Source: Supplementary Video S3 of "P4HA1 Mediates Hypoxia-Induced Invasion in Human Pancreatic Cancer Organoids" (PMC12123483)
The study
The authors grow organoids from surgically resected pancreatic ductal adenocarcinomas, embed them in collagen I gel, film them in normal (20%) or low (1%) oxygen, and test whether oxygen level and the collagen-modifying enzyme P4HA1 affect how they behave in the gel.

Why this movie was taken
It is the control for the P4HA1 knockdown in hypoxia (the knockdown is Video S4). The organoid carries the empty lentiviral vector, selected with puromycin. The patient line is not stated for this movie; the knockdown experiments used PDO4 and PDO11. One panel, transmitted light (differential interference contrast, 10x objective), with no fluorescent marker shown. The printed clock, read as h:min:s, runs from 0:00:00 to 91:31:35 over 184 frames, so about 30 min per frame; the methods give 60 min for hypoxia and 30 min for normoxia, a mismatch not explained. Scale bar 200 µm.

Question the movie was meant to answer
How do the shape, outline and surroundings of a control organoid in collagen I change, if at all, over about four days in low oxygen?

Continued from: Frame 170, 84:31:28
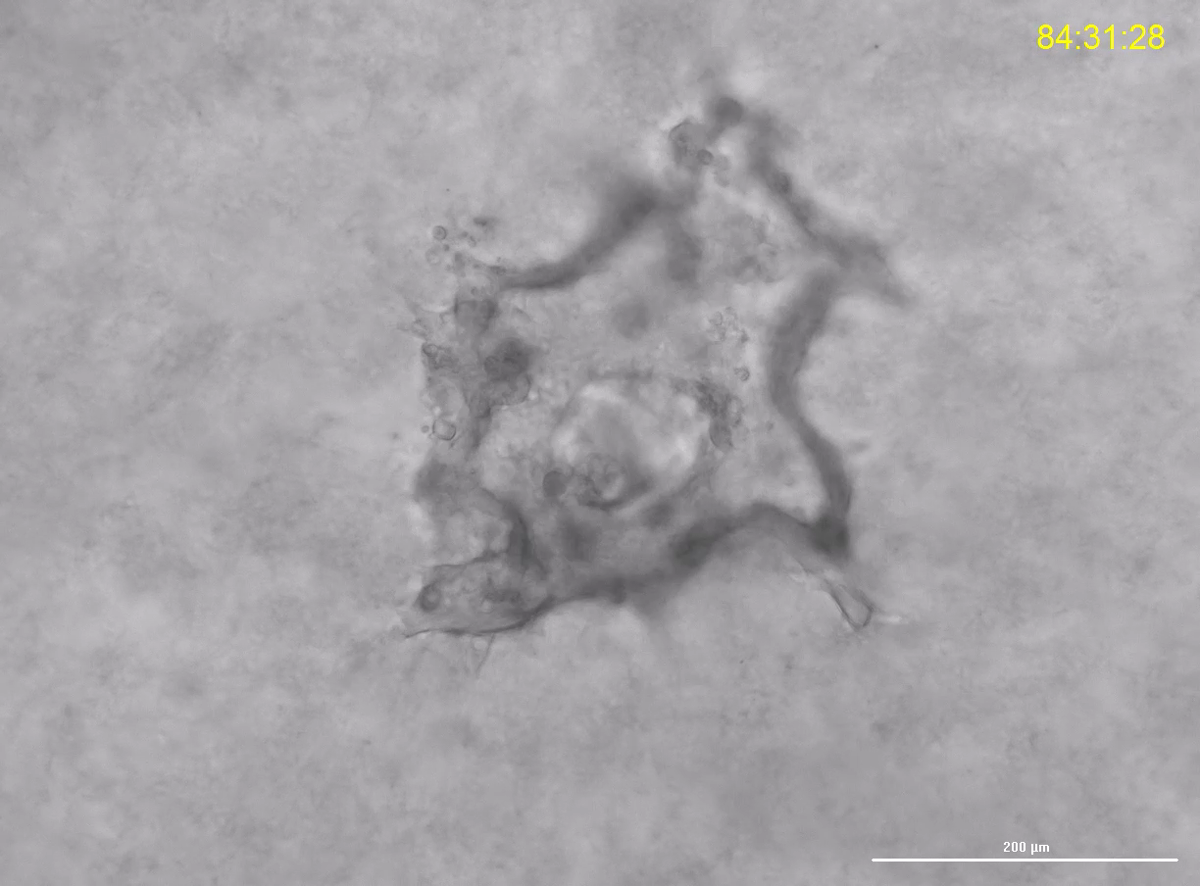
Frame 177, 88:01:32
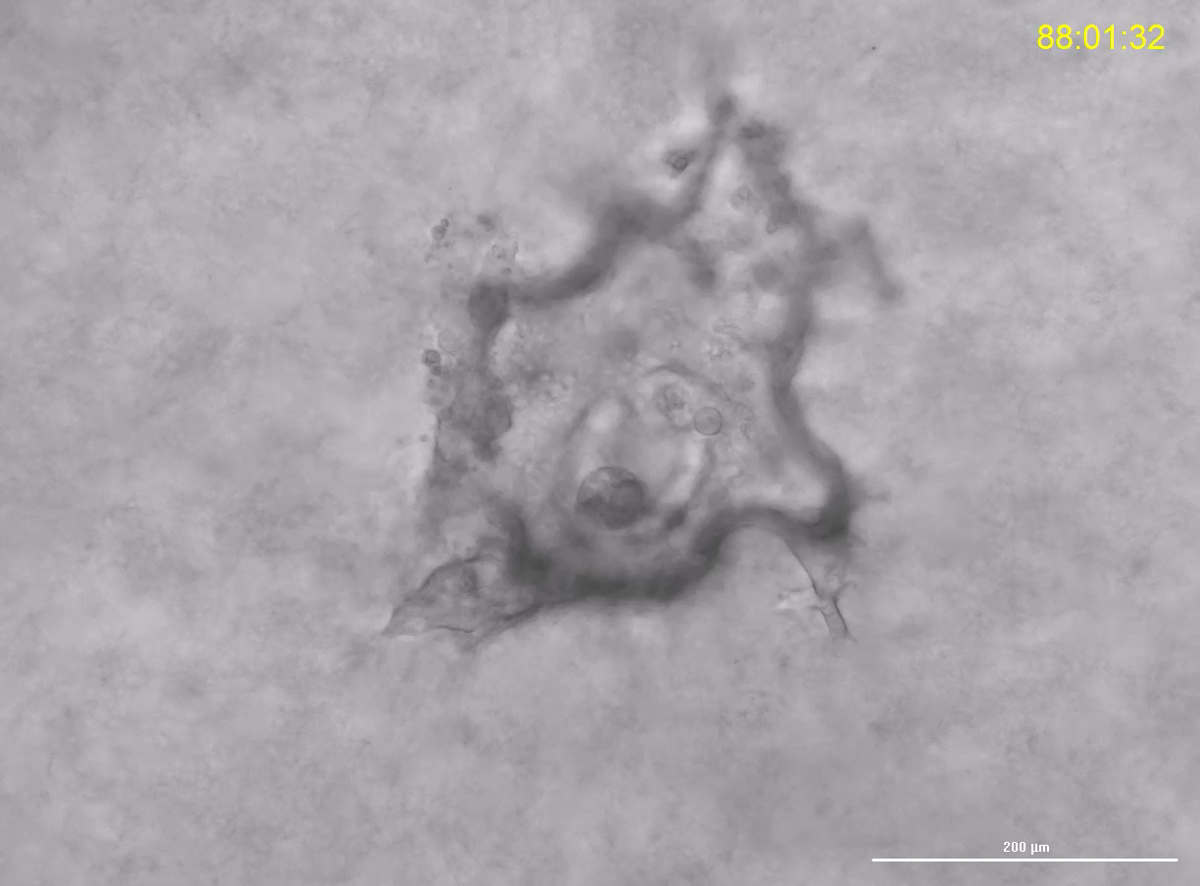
The epithelium is partly mending its disordered wall while its outgrowths keep stretching and slipping. Below the shoulder, a continuous strand of wall is traceable by 86:00, and darker, compact cells line much of it by 88:00. Neighbours may have closed ranks through contraction and crawling, weakening my idea of a lasting tear, although its lower part is blurred and refocusing could contribute. A dark rounded clump on its inner side separates slightly at 86:00 and is against the wall again by 87:00.

The process beside the old neck reaches about 85 µm by 86:00, becomes knotted, pulls back to roughly 50 µm by 87:30, then ends as a thin, branched strand. Its grip probably gave way in part, so my longer-hold reading suits it less well. The bud narrows to a clearer apex, and its flank process bends into a thin hook.

Within the ring, two adjacent bodies give way to one dark, rounded mass about 45 µm across, more likely clustered shed cells than one cell. No cell clearly invades alone.

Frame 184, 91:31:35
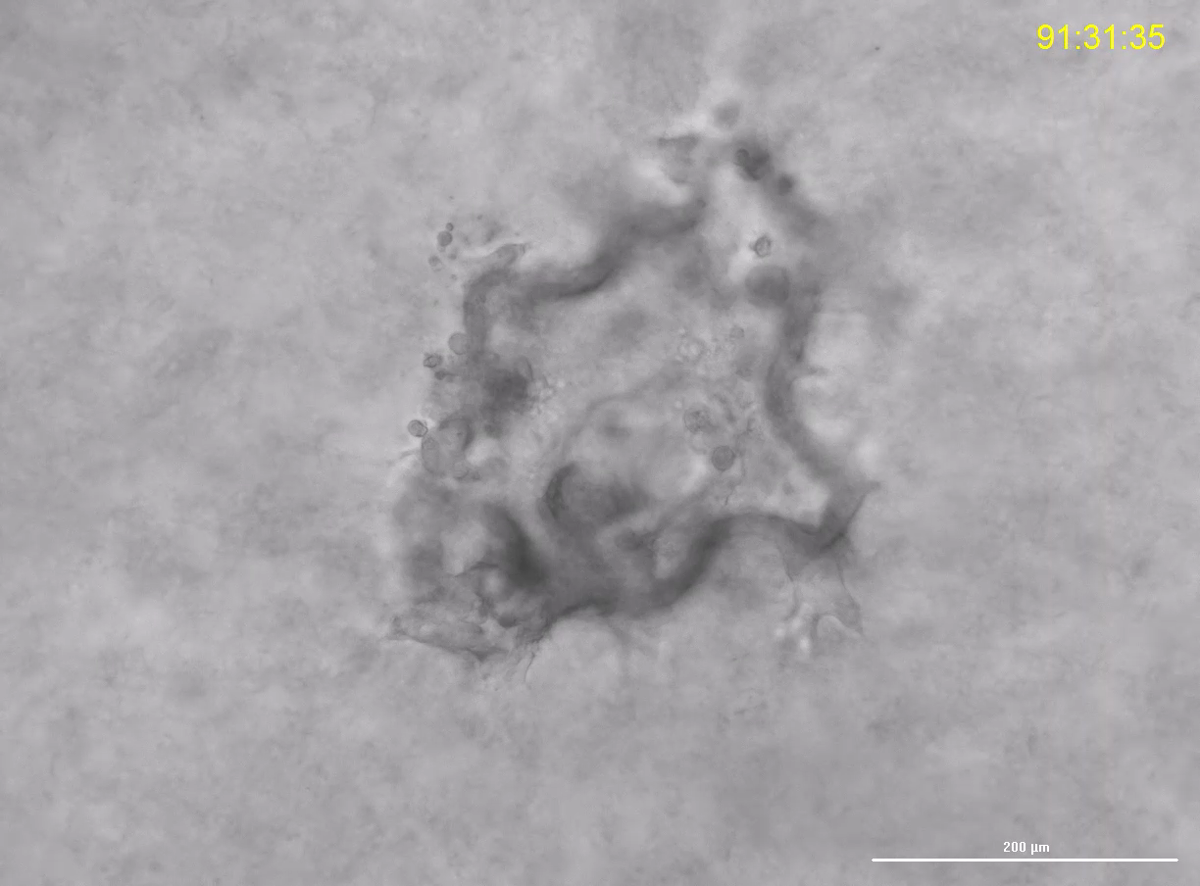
The epithelium ends the movie still remodelling by push and slip. The pale point on the lobe beside the disordered wall fills out into a rounded, cell-rich bulge by 90:00, with fine spikes at its base by 91:00, probably actin-based probing. The branched strand beside the old neck broadens by 89:00, retracts or leaves focus at 90:00, then spreads into a frayed fan about 60 µm long. The bud's hook fades, while its tip squares off at 90:30 and becomes discontinuous; its cells may be separating, withdrawing or leaving focus.

The dark mass in the ring loses its round outline by 90:00 and looks continuous with a crescent of wall, so a fold or lobe of epithelium now seems likelier than my shed-cell cluster. Rounded cells bulge outward below the shoulder, so mending is incomplete.

Over four days, the smooth cyst has become an angular epithelium spanning roughly 300 by 350 µm, processes included. Outgrowths slip one by one, yet the pull on the matrix adds up: gel texture 150–390 µm from the organoid's centre has come in by about 30 µm from every side. The epithelium repeatedly probes the collagen as a group; no lone invading cell or aligned fibre is clear.

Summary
The tumour epithelium begins as a smooth, closed cyst, about 130 by 140 µm. Three processes probably shape it: fluid transport into the lumen, which stretches the wall; actin-driven protrusion with integrin grip on collagen; and contractile pull, which draws the gel inward. It inflates until 4:00, drops, partly refills, drops harder between 6:00 and 6:30, then refills steadily. A first process grows from 13:00 to 16:00 and leaves its tip in the gel at 16:30 and again at about 25:00. From about 23:00 the surrounding gel moves toward the organoid, and keeps doing so to the end. From about 31:00, short points come and go at several sites while the cyst reaches about 200 by 225 µm. Hollow lobes form at 38:30–42:30. By 49:30 the cyst is angular, and by 64:00 star-shaped, with straight or concave walls between corners. Tapering processes of 45–85 µm then extend and retract repeatedly. Cells or fragments collect at a frayed shoulder from about 60:30, and nearby wall becomes disordered at 81:00–84:30 and partly recovers by 88:00. At 91:31 the epithelium is irregular, with blurred stretches, spanning roughly 300 by 350 µm including processes.

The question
This movie answers much of it. Shape and outline: the control organoid does not stay a smooth cyst (0:00, 4:30) but becomes lobed (42:30), star-shaped (71:31) and finally irregular with frayed outgrowths (91:31). Its outgrowths stay mostly attached and many retract or lose their tips, so this is collective probing, at most early invasion; no cell clearly migrates away alone. Surroundings: the gel is drawn in from all sides, by about 30 µm at 150–390 µm from the organoid's centre, and small bodies accumulate beside the wall. Fibre alignment and new collagen cannot be resolved at 10x without a label, and late blur hides whether the wall and lumen stay closed. In the knockdown movie the gel comes in only about 11 µm, but that organoid is smaller and there is one of each, so this suggests rather than shows a role for P4HA1. Nothing here separates the effect of hypoxia.

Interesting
First, the cyst fills and drops twice, losing about a tenth of its estimated volume at 4:00–4:30 and about a fifth at 6:00–6:30, with partial refilling between. A junctional leak that opens under tension and reseals could limit pressure. The two drops are fairly certain, their cause is not. Luminal dextran with a tight-junction reporter, in 3D, would show leakage; blocking myosin or ion transport would separate contraction from secretion.

Second, the gel moves inward while the organoid expands, the reverse of what swelling alone should do. A spike at 40:00 precedes a hollow bulge at the same corner, and process tips stay in the gel at 16:30 and about 25:00, so grip can outlast the process. Gripping cells may pull collagen in and set where the sheet buds. I am confident of the gel movement, less of what drives it. Beads in the gel, labelled collagen, and blocking myosin or β1 integrin would test this; washing out the contraction would show whether the collagen springs back.

Third, small bodies gather at the frayed shoulder near the wall that later becomes disordered. Local death may weaken it, or tension may tear it and kill cells. Confidence is low because focus changes. A live caspase reporter with membrane label would give the order.

